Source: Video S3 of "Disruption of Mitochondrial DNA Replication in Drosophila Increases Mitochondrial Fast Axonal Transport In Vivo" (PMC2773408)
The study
The authors use Drosophila larvae with mutations in the two subunits of DNA polymerase gamma, the enzyme that copies mitochondrial DNA, and test what this does to mitochondria and to the transport of organelles along motor axons in the living animal.

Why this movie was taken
It is the control (wildtype background) for the synaptic vesicle part of the work, to be compared with a mutant movie. An intact crawling-stage third-instar larva, anaesthetised with chloroform, expresses synaptobrevin tagged with GFP (UAS-n-sybGFP) in motor neurons under D42-Gal4; the GFP marks synaptic vesicle precursors. A single confocal plane of one of the most medial segmental nerves, close to the ventral nerve cord, was taken every 2 s at 25°C on a swept-field confocal microscope. Playback is 15 times real speed. One panel, with a title card; the first and last usable frames supplied show only this card. Which end of the nerve faces the cell bodies is not stated, nor is a scale.

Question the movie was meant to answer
How, if at all, do synaptic vesicle precursors move along the axons of a control nerve, in which directions, how often and how fast?

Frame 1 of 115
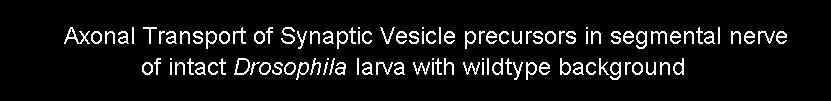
The system is the motor axon of a fly larva, a long, thin process that must supply a distant neuromuscular junction from a cell body in the ventral nerve cord. Motor axons run bundled and glia-wrapped in the segmental nerves, alongside sensory axons. Synaptic vesicle proteins are made in the cell body and shipped as precursors along microtubules, whose plus ends point toward the terminal. In other work on fly larvae, the kinesin-3 Unc-104 drives most outward movement of these precursors and dynein drives return movement, with single carriers often running, pausing or reversing. Both motors burn ATP, which is why a defect in mitochondrial DNA replication might plausibly slow traffic.

Here D42-Gal4 puts synaptobrevin-GFP, a vesicle membrane protein, on these carriers in motor neurons, so moving GFP will report cargo movement; stationary signal could be paused carriers or tagged protein elsewhere in axonal membrane. This control asks how the carriers behave with the polymerase intact, in an undissected larva.

The nerve's state cannot yet be judged: this frame shows only the title card, naming the wildtype background. Because the cell-body end is not stated, opposing directions may be visible later without being assignable as outward or return.

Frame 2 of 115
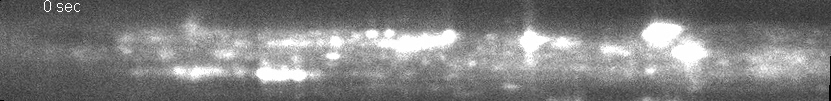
The motor axons of this control nerve hold their synaptobrevin-GFP very unevenly at 0 s. Small puncta and a few much larger accumulations lie in rows along the nerve, probably in several neighbouring axons, over a diffuse haze. In other work, single vesicle precursors are too small to resolve, so the small puncta could each be one carrier or a tight cluster. The large, elongated accumulations are too big for that: probably many carriers paused together, or tagged protein held in larger endosomal membranes or local axon swellings. They are saturated, so their cargo load cannot be compared and carriers crossing them would be hidden. The haze probably combines synaptobrevin in axonal plasma membrane, faint carriers and axons out of focus.

Since this is the control, large accumulations alone do not indicate a polymerase defect. A single time point cannot separate running from parked cargo; that needs the following frames.

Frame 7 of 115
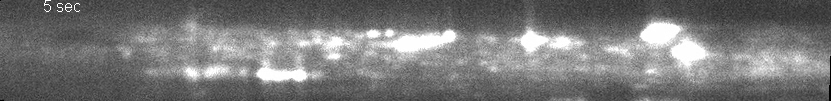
The motor axons are moving some carriers while most of their tagged membrane stays parked. The clearest runner is a small carrier near the edge of the nerve. It makes nearly equal steps in every frame, covering about one-sixth of the imaged length in 5 s toward the end with the two largest adjacent accumulations, without pausing or reversing. Such steady, one-way progress fits a motor walking on microtubules, not diffusion, and whole-nerve drift is ruled out because its neighbours stay put. Kinesin-3 or dynein could be responsible, since the cell-body end is unknown.

In another row, two puncta close up, overlap and separate again. Probably one carrier overtook a nearly stationary one, but rebounding or exchanged identities are possible. The large accumulations hold position, supporting stalled or anchored cargo; brief traffic through them would be hidden by saturation.

The on-screen clock advances 1 s per frame, not the stated 2 s, and without a scale no absolute speed can be given.

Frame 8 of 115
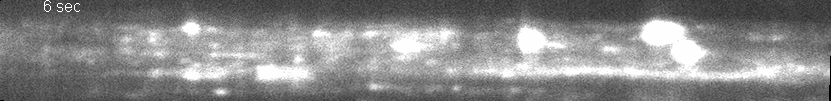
The axons did not rearrange their cargo in this second; the focal plane most likely shifted to a different depth in the nerve, through a small twitch of the larva or refocusing. A continuous strand of synaptobrevin-GFP appears at once along nearly half the imaged length, far too much for the steadily stepping runner's pace, and new puncta appear simultaneously in several rows. The strand is probably an axon newly in focus, with tagged protein spread through its plasma membrane or many unresolved carriers, not a wave of transport.

The largest accumulations keep their places along the nerve, so there was little lengthwise slip, and they probably extend through enough depth to remain visible. The elongated accumulation mid-nerve looks shorter and rounder, but this need not mean its cargo left. The runner cannot be followed securely across the shift, so its disappearance is not evidence of stopping; new tracks must start here.

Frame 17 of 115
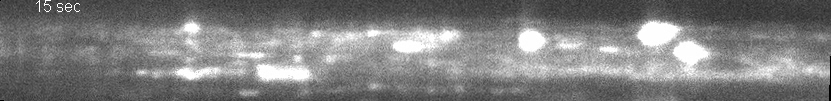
The axons keep most carriers parked in this interval, and one small carrier shows the switch from running to pausing. In the outermost row, along the edge where the first runner passed, it advances by about 2.5% of the imaged length toward the end with the two largest accumulations, stops by 8–9 s, and creeps only slightly by 15 s. Nearby puncta and the large accumulations stay put, so this is not nerve drift. Its motors probably detached or were held by a tether, obstacle or opposing motor; these cannot be separated here.

In a central row, a faint punctum probably moves the other way, away from the largest accumulations, by about 3.5% of the length between 10 and 15 s. If it is one carrier, opposite motors may already be at work in this nerve.

In a neighbouring row, faint signal strung along the axon gives way by 9–11 s to a short, brighter streak that then persists, probably carriers gathering at one stopping point, though refocusing could contribute. The gap between the two largest accumulations fills at 6–7 s and clears gradually over the next few seconds, as expected of blur from the focus shift rather than a carrier crossing.

The long strand dims within seconds along its whole length, supporting the focus-shift reading rather than cargo leaving.

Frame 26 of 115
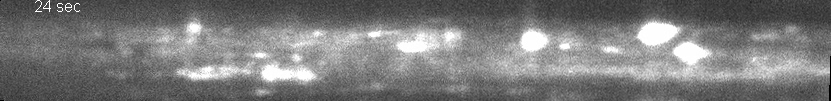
The motor axons keep nearly all their tagged membrane parked, while a faint carrier probably travels opposite to the first runner. Beyond the two largest accumulations, in the row along the nerve edge, a punctum lies progressively nearer to them from 15 to 24 s. It gains about 6% of the imaged length at roughly a fifth of the first runner's pace, while the accumulations hold still. A slow or frequently pausing motor fits, but parked puncta in the same row make its identity uncertain.

The small carrier that paused in the outermost row stays near its stopping place until 23 s. At 24 s a punctum in that row lies about 2% of the length ahead, probably the same carrier resuming its run; one frame cannot confirm this.

In a central row, the short streak shrinks from its trailing side to a compact punctum. Carriers may be clustering, or some may have left. Conversely, one accumulation loses its bright focus after 19 s and becomes an even streak, suggesting clustered cargo spreading along its axon. Small focus changes could contribute to both.

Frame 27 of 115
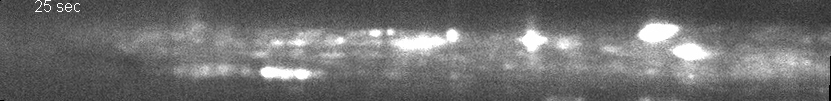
The axons probably did not move this much cargo in one second; the focal plane has most likely returned to about the depth of the first 5 s. Changes strike several rows together: a bright punctum at the nerve edge disappears, the streak trailing the long accumulation on the opposite side fades to faint patches, and new puncta sharpen in the central rows. The largest accumulations keep their places along the nerve, arguing against lengthwise slip or a wave of transport.

Two neighbouring puncta reappear along one nerve edge within half a percent of the imaged length of where they lay at 0–5 s, before the plane first moved away. They are probably the same two carriers, parked for about 25 s just out of focus.

The mid-nerve accumulation abruptly appears longer, as it did at the start, because the plane now cuts more of an axon segment filled with tagged membrane. Since depth alone can alter its shape this much, the earlier suggestions of cargo clustering or spreading are weakened.

The carrier thought to have restarted in the outermost row on the opposite edge is not visible at this depth, so its renewed run remains unconfirmed.

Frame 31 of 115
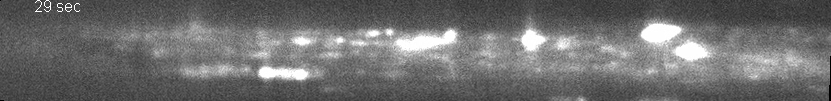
The motor axons keep most of their tagged membrane parked, while one small carrier runs past the smaller of the two largest accumulations. In a row beside that accumulation, a punctum lies farther on in each frame from 25 to 29 s. It covers about 5% of the imaged length in the first runner's direction at roughly half its pace, and a neighbouring punctum and both accumulations hold still. This fits a motor walking in an adjacent axon or track, unhindered by the large store beside it.

In a central row, one pair of puncta probably merges. Both are distinct at 25–26 s. The rear one then creeps toward its neighbour and dims, and by 29 s only a faint trace remains behind a neighbour that is now brighter. A slow carrier probably caught up with a parked one and now overlaps it. Fusion cannot be told from close packing, and a local depth change could explain some of the dimming.

Slightly ahead in this row, a stationary punctum elongates at 27 s, and faint signal then lies progressively farther beyond it at 28 and 29 s. A dim carrier may have passed or left it, moving the same way at about a third of the first runner's pace. If so, parked cargo need not block its axon.

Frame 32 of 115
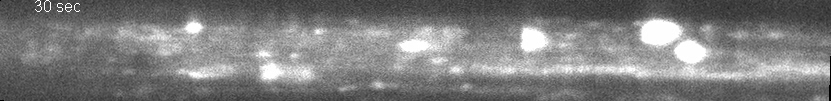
The axons probably kept their cargo in place during this second, while the focal plane returned to a depth close to the one first reached at 6 s. A continuous strand of synaptobrevin-GFP reappears at once along nearly half the nerve, and the mid-nerve accumulation again looks short. Meanwhile the two nerve-edge puncta vanish and other puncta appear in several rows. The largest accumulations keep their places, so the nerve did not slide lengthwise.

The strand's return strengthens the view that it is a persistent axon coming in and out of focus, with tagged protein in its membrane or many unresolved carriers, rather than a passing wave of transport. The bright punctum newly visible at the nerve edge, far from the largest accumulations, may be the one lost at 25 s, which would suggest parked cargo, but its identity is not secure. The apparently merged pair cannot be followed across this shift, so whether it stays together remains unresolved.

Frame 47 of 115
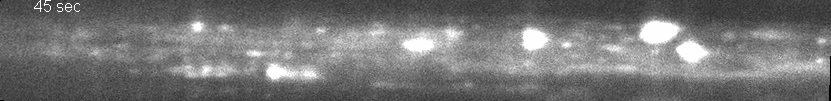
The motor axons keep most of their tagged membrane parked, but one small carrier makes the longest run so far. In the outermost row, along the first runner's edge, it advances in the same direction across nearly a quarter of the imaged length between 30 and 45 s, about half the first runner's average pace. It meets a parked punctum at 32 s and emerges ahead of it, then slows and waits at 38–40 s just short of a second one. By 42–43 s it has passed that too and runs on, dimmer. A motor that walks, stalls and restarts explains this better than diffusion. The two parked puncta did not stop the carrier for long, so it probably changed microtubule track or ran in a neighbouring axon. The image of the run is weakest at 43–45 s, where identity is least certain.

The bright punctum at the opposite nerve edge shifts forward by less than 1%, matching the nearby mid-nerve accumulation, so the tissue moved slightly and this carrier did not run. In a central row, one punctum creeps slightly backward while its neighbours edge forward, perhaps weak reverse transport or tethered cargo shifting.

The continuous strand dims along its length while other puncta sharpen, as it did after 6 s. This again suggests gradual refocusing rather than cargo leaving the axon.

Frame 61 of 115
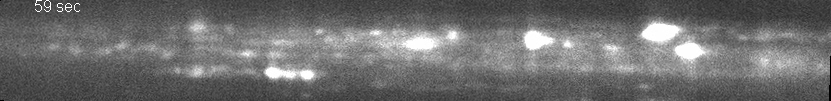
The motor axons still send carriers both ways past a largely parked population. In the outermost row, the carrier followed until 45 s probably runs on to 48 s, then steps back by about 3.5% of the imaged length by 50 s. It sets off forward again from 51 s, covering about a tenth of the length by 57 s and nearly stopping by 59 s. Only one bright punctum lies in this stretch in each frame, so a brief takeover by an opposing motor is likelier than a swap of carriers, though a swap is possible. Its fastest steps, at 52–54 s, approach the first runner's.

In a central row, a punctum probably moves slowly the other way, away from the largest accumulations. It leaves its place at 51–52 s, covers about 3% of the length by 56 s and then stays. The accumulations and the nerve-edge puncta do not shift with it, so tissue drift cannot explain it.

The long accumulation near the outermost row resolves into two linked foci, probably separate clusters within one axon. It shifts slightly back and then returns, which suggests tissue movement. The opposite-edge punctum blurs as puncta beside the mid-nerve accumulation sharpen, so refocusing is likelier than lost cargo.

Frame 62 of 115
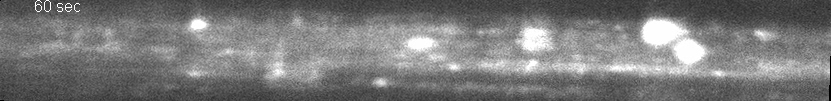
The axons probably kept their cargo in place during this second, while the focal plane jumped back to about the depth seen at 6 and 30 s. The continuous strand of synaptobrevin-GFP reappears at once along nearly half the nerve, for the third time. The two linked foci fade to faint patches, and the mid-nerve accumulation turns dimmer and more diffuse, as expected if the plane now misses its centre. The two largest accumulations keep their positions, so lengthwise slip was small.

The nerve-edge punctum that had blurred sharpens again at almost the same place. This supports the earlier reading that it went out of focus rather than lost cargo, and suggests a carrier parked for about 30 s.

In the outermost row, a punctum brightens far behind the carrier that had nearly stopped at 59 s. It sits where the carrier passed a parked punctum at 32 s, so it is probably that same parked cargo back in focus, held there for about half a minute. At the carrier's own last position only a faint trace remains, so it may have stayed there just out of the plane.

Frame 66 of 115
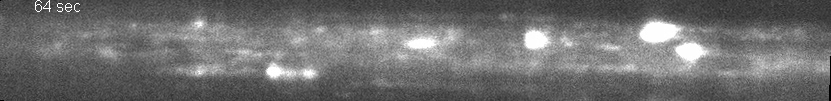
The motor axons keep their large stores parked through these four seconds, while one or two small carriers probably move opposite to the first runner. In a central row, a punctum steps back by about 2.5% of the imaged length between 61 and 64 s, probably the carrier that had stopped there before the focal plane moved. Beyond the largest accumulations, another appears at the limit of view and lies about 4% nearer by 64 s. Both are dim, so swaps of identity are possible, but the accumulations beside them do not shift.

The one large change, between 60 and 61 s, is almost certainly the focal plane moving back: the continuous strand fades along its length just as the two linked foci return and the mid-nerve accumulation becomes compact and bright again. The linked foci reappear in nearly the same place and then hold their spacing to 64 s, supporting clusters anchored or stalled in one axon that had only left the plane. The nerve-edge punctum dims but stays put.

The outermost-row carrier disappears with the refocusing, so whether it stopped or ran on stays unknown.

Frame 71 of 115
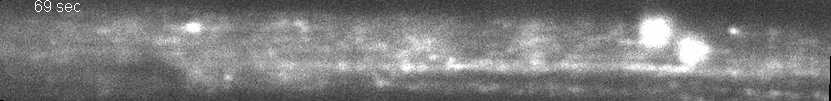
The axons keep their large stores parked through 68 s, then the focal plane almost certainly jumps again, farther than before. Between 68 and 69 s both mid-nerve accumulations and the linked foci almost vanish, while the continuous strand and fresh puncta appear along more than half the nerve. No axon could clear that much membrane from separate sites in one second. The two largest accumulations stay in place but turn rounder and blurrier, so part of what remains may be out-of-focus light from very dense cargo.

A small carrier probably creeps against the first runner's direction just beyond the largest accumulations. A faint punctum there moves about 2% of the imaged length nearer to them between 65 and 69 s, and the jump brings it into sharp focus at the end of that path. Its pace is only about a sixth of the first runner's, so it may pause often.

Before the jump, a faint punctum beside the compact mid-nerve accumulation becomes clear by 67 s without travelling, and the linked foci dim from 66 s without moving. Slow refocusing explains both better than arriving or departing carriers. The nerve-edge punctum sharpens near its old place, still consistent with a parked carrier.

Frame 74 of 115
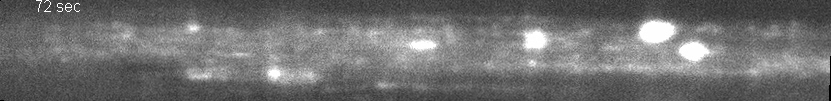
The axons show two small carriers probably travelling opposite to the first runner, while their large stores never left. The sharp punctum beyond the largest accumulations steps nearer to them in every frame from 69 to 72 s, by about 3% of the imaged length in all. The nerve-edge punctum wavers by less than half a percent and ends where it began, so whole-tissue movement cannot explain this. A second punctum, between the largest accumulations and the compact mid-nerve one, appears at 70 s and moves the same way by nearly 2% by 72 s. Both lie in the row along that edge, so they may share an axon and a motor type, but this is a guess.

As the focal plane returns over about two seconds, both mid-nerve accumulations re-form at their old positions, as diffuse glows at 70 s and compact bodies by 71 s. The linked foci return too, while the continuous strand fades. This order fits passing back through a stationary object's depth; cargo delivered by motors should arrive along the axon. The two largest accumulations sharpen and elongate again, supporting blur as the cause of their rounder shape.

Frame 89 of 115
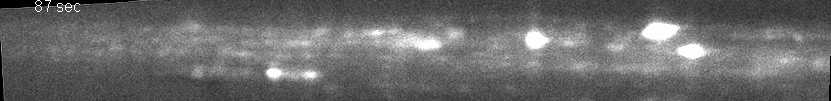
The motor axons keep their large stores parked while two small carriers probably continue against the first runner's direction. The carrier beyond the largest accumulations approaches them until 80 s, covering another 3% or so of the imaged length before their glare hides it. The second moves from beyond the compact mid-nerve accumulation to its edge between 72 and about 82 s, covering nearly 4%, and then cannot be separated from it. Both keep to roughly a sixth of the first runner's pace. The accumulations stay still, so slow or often-interrupted motor travel fits better than drift.

Traffic also goes the other way. Beyond the largest accumulations, a faint punctum lies progressively farther out from 82 to 88 s, gaining 8% of the length at about half the first runner's pace. It cannot be separated at 83 s, and parked puncta share its row, so this run is less secure.

The linked foci keep their spacing throughout, strengthening the case for stalled or anchored clusters.

At 87 s the mid-nerve accumulation gains a broad tail and nearby puncta brighten as a cluster behind the linked foci dims. The image was also realigned here, so the larva probably twitched, changing the depth sampled rather than spreading cargo.

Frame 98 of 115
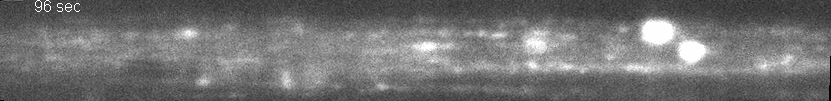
The axons have kept their stores of tagged membrane in place while the nerve settles after the probable twitch. The linked foci collapse to faint patches between 87 and 89 s, the mid-nerve accumulations blur and the continuous strand reappears, the same set of changes as in the 69 s focus jump. The realignment then relaxes over about two seconds, supporting whole-tissue movement.

Just past the compact mid-nerve accumulation, on the side away from the largest ones, a clear punctum appears and creeps backward by about 1.5% of the imaged length between 91 and 95 s. It lies in the row and about where the carrier that reached the far side of that accumulation near 82 s would be expected at its earlier pace. It may be the same carrier, having passed through or beside parked cargo, but the accumulation's glare and the focus change hide the link.

The plane stays near the strand until 96 s, showing beads along it as well as a continuous signal. One beside the compact accumulation stays put from 93 s, and another just before the largest accumulations from 90 s, so this axon probably holds paused carriers as well as tagged plasma membrane. Other beads come and go too quickly to track. The opposite-edge punctum again sits near its old place, as parked cargo would.

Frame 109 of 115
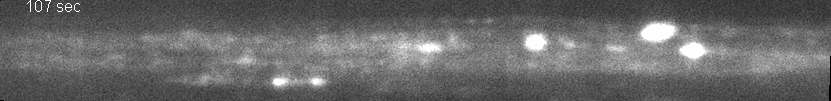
The motor axons show two carriers probably running opposite to the first runner. The one just past the compact mid-nerve accumulation speeds up, moving back by nearly 6% of the imaged length between 97 and 102 s at about a third of the first runner's pace. In the faint outer row along the same edge, another covers about 7% in only 3 s, from 100 to 103 s. That is three-quarters of the first runner's pace, so opposite runs need not be slow.

The fast carrier is heading for a second punctum that had stayed near one spot since 99 s. At 104 s only one punctum is seen there, and it then moves back at about a quarter of the fast pace until 107 s. The runner may have caught up with a parked carrier, or slowed while the other restarted; the two cannot be told apart. The accumulations hold still throughout.

Elsewhere the cargo stays parked while the focal plane drifts back over about ten seconds. The strand fades along its length, and the mid-nerve accumulation condenses in place. The linked foci return one after the other near their old positions, with the trailing focus first, probably because they lie at slightly different depths. A bead on the strand just before the largest accumulations holds position until 105 s, supporting paused cargo there.

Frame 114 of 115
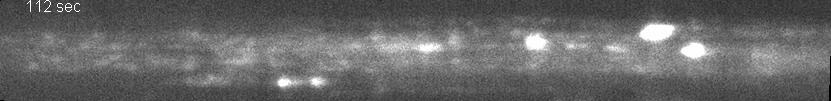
The motor axons end the recording with their large stores of synaptobrevin-GFP still parked, while one small carrier continues slowly opposite to the first runner. In the faint outer row along the nerve edge it can be followed in every frame from 107 to 112 s, moving back by about 2% of the imaged length. This is roughly a fifth of the pace of the fast carrier at 100–103 s. Its steady slow progress could be a motor working against load or tethers, or frequent pauses too short to resolve. The accumulations move far less.

The trailing linked focus edges forward by about half a percent, mostly by 110 s, while its partner barely moves. Their spacing narrows slightly, so this cluster may have some slack on its anchor, although tissue stretch or a changed depth could do the same. A punctum seen just before the larger accumulation at 110 s is gone a second later and cannot be tracked.

Over nearly two minutes, this control nerve shows mostly stationary tagged membrane among small carriers that run both ways, pause and restart. Runs opposite to the first runner are mostly slow, but one is not. Repeated focus shifts prevent a reliable count, and absolute speeds and outward or return identities remain unknown.

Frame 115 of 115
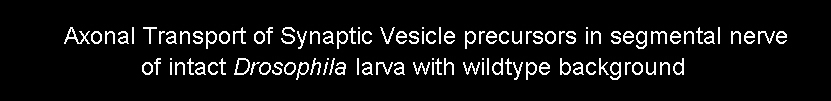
The motor axons are no longer in view: the title card has returned, so nothing new can be said about the carriers after 112 s. In the last image of the nerve, the largest accumulations, the compact mid-nerve one and the linked foci all still held their synaptobrevin-GFP, consistent with long-lived stalled or anchored membrane.

With the cell-body end unknown, neither direction of travel can be called outward or return, so either kinesin-3 or dynein could have driven each run.

As a control, the nerve shows that parked cargo, and small carriers running both ways with pauses and an apparent reversal, can occur with polymerase gamma intact. A defect in the mutant would therefore have to appear as a change in run frequency, speed or direction, which this one repeatedly refocused nerve cannot quantify alone.

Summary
Motor neurons make synaptic vesicle proteins in the cell body, and motors carry the precursors along axonal microtubules. In other work, kinesin-3 drives outward and dynein return movement, and carriers often pause, in worm motor neurons mostly at microtubule ends (PMC7873188); fly axons also need the kinesin-3 Unc-104 (PMC5605197). Here most synaptobrevin-GFP stays parked: the two largest accumulations, the mid-nerve accumulations and the linked foci keep their places within about 2% of the imaged length from 0 to 112 s. They are probably stalled carriers, larger endosomal membranes or axon swellings.

Small carriers move among them in both directions. Toward the largest accumulations, one runs steadily at 0–5 s, another runs and pauses at 6–15 s, and one crosses nearly a quarter of the imaged length at 30–45 s, passing two parked puncta. It probably then steps back briefly and runs on until 57 s. Others go the same way at 25–29 and probably 82–88 s. Carriers probably run the opposite way at 10–24, 51–64, 65–82 and 91–112 s, usually slowly.

The abrupt whole-nerve changes near 6, 25, 30, 60, 69 and 87 s are almost certainly focus shifts or twitches. A continuous strand fades and returns with them, so it is probably an axon, not a wave of cargo.

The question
The movie answers it partly. Precursors move as small carriers along tracks, in both directions, past a large parked pool. Movement one way is clearest at frames 2–7 (about one-sixth of the imaged length in 5 s, or 3% per second), frames 32–47 (about half that pace, with a wait of 2–3 s) and frames 51–61. Movement the other way is clearest at frames 67–82, 72–82, 93–104 and 106–114. These opposite runs mostly cover 0.4–1.1% of the length per second, but one reaches 2.4% at frames 102–105.

Frequency cannot be counted reliably through repeated refocusing in a single plane. Outward and return cannot be assigned, and absolute speed is unavailable: there is no scale, and the clock steps 1 s per frame against the stated 2 s. The mutant vesicle movie also steps 1 s while the mitochondrial control steps 2 s, so 1 s may be the true interval for the vesicle movies.

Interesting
1. Large accumulations persist in a control nerve, and a similar body stays parked in the mutant vesicle movie, so they are not specific to either. They could be anchored reserves, endosomes or autophagosomes, or an effect of overexpression or chloroform. I am confident they persist, but not of their nature. Photobleaching would test turnover; endosome and autophagosome markers, endogenously tagged synaptobrevin and another anaesthetic would separate the causes.

2. Parked cargo need not block a carrier. The run at 30–45 s passes two parked puncta, waiting at one, and its apparent backward step at 48–50 s suggests opposing motors on one cargo. Confidence is moderate, because overlap with a neighbouring axon and swapped identities are possible. Photoactivating single carriers, with faster volumetric imaging and a microtubule label, would test it.

3. The two directions seem to differ in pace: the clearest runs toward the largest accumulations are fast, and most opposite ones are slow. Different motors could explain this, or slow carriers may simply pause often or be a different membrane, such as endosomes. Confidence is low to moderate, from few tracks in one nerve. Imaging with the cell-body end marked, and with kinesin-3 or dynein reduced, would test it.

